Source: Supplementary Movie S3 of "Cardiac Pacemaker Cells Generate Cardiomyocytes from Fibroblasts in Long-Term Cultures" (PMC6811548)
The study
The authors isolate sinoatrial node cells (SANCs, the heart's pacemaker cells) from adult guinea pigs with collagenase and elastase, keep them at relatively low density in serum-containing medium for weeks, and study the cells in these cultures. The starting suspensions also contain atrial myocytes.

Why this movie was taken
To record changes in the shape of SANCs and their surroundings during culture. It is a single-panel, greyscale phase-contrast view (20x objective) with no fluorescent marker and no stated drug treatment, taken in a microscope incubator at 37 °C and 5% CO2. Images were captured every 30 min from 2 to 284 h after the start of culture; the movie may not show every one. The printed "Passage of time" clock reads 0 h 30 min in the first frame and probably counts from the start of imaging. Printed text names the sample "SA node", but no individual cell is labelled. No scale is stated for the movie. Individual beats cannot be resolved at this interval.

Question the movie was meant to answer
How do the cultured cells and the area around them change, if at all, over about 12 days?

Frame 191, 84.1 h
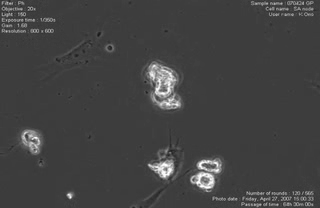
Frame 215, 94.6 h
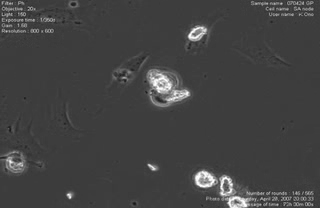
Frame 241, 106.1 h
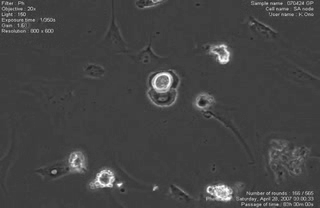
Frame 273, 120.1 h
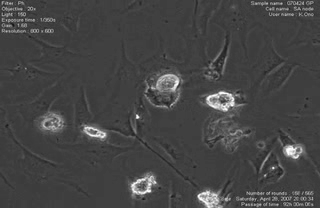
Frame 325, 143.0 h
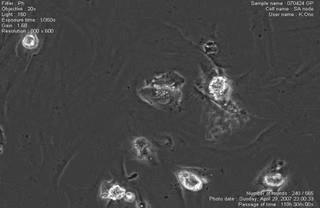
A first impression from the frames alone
The two halves of the central group may flatten one after the other, about 16 h apart. Frames: at about 73 h on the printed clock the group is a bright granular mass with a tapered neighbour and a smooth dome. By about 75 h it is one bright sphere over a flat lower lobe with a nucleus-like oval. The sphere stays bright until about 90 h, is flattening by 92 h and is part of a granular polygon by 98 h. The notes read the lower lobe as the pale neighbour. Inference: it could instead be the lower of the two original myocytes, already spread by 75 h, with the upper one following later. That would make spreading a cell-by-cell switch after days of rounding, and would change which cell is the later polygon. Known background: isolated adult cardiomyocytes often round in serum before respreading, but the trigger here is not shown.

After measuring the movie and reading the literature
One half of a pacemaker-cell pair flattens first
In one group of cultured heart pacemaker cells, one side is a thin lobe from about day 2.5 while the bright round body beside it collapses only around day 4, but unlabelled images cannot show whether this is two cells flattening in turn, one fused cell, or another cell joining.

What cannot be tested comes first: this movie has no membrane, nuclear or cell-type label, so it cannot show whose body forms the lower lobe. Everything here concerns one group in one movie.

Heart muscle cells taken from an adult often round up in culture and later flatten. The first reader proposed that the two cells at the centre flattened one after the other, about 16 h apart.

The later half is sound. A bright sphere sits over a thin lower lobe from 75 h on the printed clock. It stays bright to about 92 h, then collapses by 96-98 h: bright pixels fall from 216 to 55 between frames 269 and 281, leaving a granular polygon.

The earlier half needs correcting. A dome-shaped rim is already there at about 56 h. Profiles across it grow gradually, with setbacks, to resemble the later lobe: correlation at most 0.15 up to frame 151, 0.46 at 163, 0.86 at 215. The pale neighbour is visible as a separate body when the dome appears, so it is not the whole lobe then. But it had crossed that very spot just before, and later touches the dome, so a contribution from it is not excluded.

The sudden look at 73-75 h is suspect. Rounds are missing, the background grey steps from 61 to 64, and the neighbour is gone. The paper replaced medium every three days, so a medium change or refocus is possible, though not stated for this movie. Change elsewhere in the field was not unusual.

Who the lobe belongs to remains open. Notches, an oval outside the sphere, and a sphere no larger than one original cell favour two cells in different states. Against this, a second rounded body still sat beside the dome at first, both bright bodies then seemed to join, the oval appeared only after the gap, and the measured waist is shallow. One fused body on a two-lobed skirt, or an added non-myocyte, fits nearly as well. The upper body had its own skirt by 75 h, so a clean cell-by-cell switch is not shown.

The paper pictures this group in Figure 1C and says such pairs 'appeared to fuse', with fibroblast-like cells attaching. It reports no test of either. In adult rat myocytes, rounding followed by spreading from day three, in only some cells at a time, is established. The point left is narrow: the 84 h picture can also be read as one flat and one round cell. Membrane and nuclear dyes in repeat cultures would decide it.

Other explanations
A. One fused or stacked myocyte body on a two-lobed skirt (about 30%). For: the bodies merge visually at frames 119-149 and again at 205-213; the source paper calls this apparent fusion; granular contents seem to slide over the lower lobe at 277-291. Against: notches, an oval outside the sphere, small sphere.
B. The lobe is, or includes, a non-myocyte (about 30%): the pale neighbour, which crossed this spot at frames 151-161 and vanished at 217, or a small dark cell that touched the group near frame 109. For: both of the neighbour's events coincide with changes in the lobe; the paper says fibroblast-like cells attached by 84 h. Against: at 163-169 dome and neighbour are both visible; at frame 217 a new bright elongated cell lies about 90 px away, so the neighbour may have left (not traceable).
C. Medium exchange, refocus or skipped frames as the whole story (about 5%; a likely contributor to the sudden look at 75 h). For: missing rounds and background step; medium was replaced every 3 days. Against: sphere and lobe stay unequal for about 17 h afterwards, the later collapse takes several frames, and change elsewhere is unexceptional.

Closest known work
Nearest: PMC5161327 (opened): adult rat ventricular myocytes in 20% serum round down, start spreading about day 3, and 14.7% have pseudopodia by day 6. Same sequence and, at population level, staggered timing; differs in cell type, with no touching pair followed. Left as new: at most one pacemaker-cell pair in which the halves flatten at different times.
PMC6811548 (source, opened with Fig. 1): same group; reads the pair as apparently fusing, with fibroblasts attached.
PMC7353499 (passages opened): about 70% of rat myocytes round by 48 h in serum; mentions a video; not pacemaker cells.
PMC2933247 (passages opened): adult myocytes flatten and dedifferentiate; time-lapse tracking; no pair comparison.
PMC6906479 (passages opened): mouse myocytes round in days 3-5.
PMC8749457 (passages opened): nodal cells remodel in culture; followed only to 40 h.
PMC4498233 (abstract only): labelled stem cell-myocyte fusion, the kind of test missing here.

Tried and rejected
Phase-correlation shift and fixed debris: no field change at 215-217. Changed-pixel fraction as a sign of an intervention: withdrawn, 66th percentile only. Outer-edge position as a date for the dome: does not discriminate, since early frames give nearly the same edge; profile shape does. Threshold footprint: unstable (1156 to 4096 px), not used. Outline width: corrupted by passing cells, only a shallow waist. Tracking the neighbour across the 2 h gap: not resolvable. Repeats in S1, S2, S4: wrong culture stage. S5-S8 not opened; the text links S4-S5 to calcium recordings, S6 to cell destruction and S8 to field stimulation. Fusion search in adult or nodal myocytes: no direct precedent found.

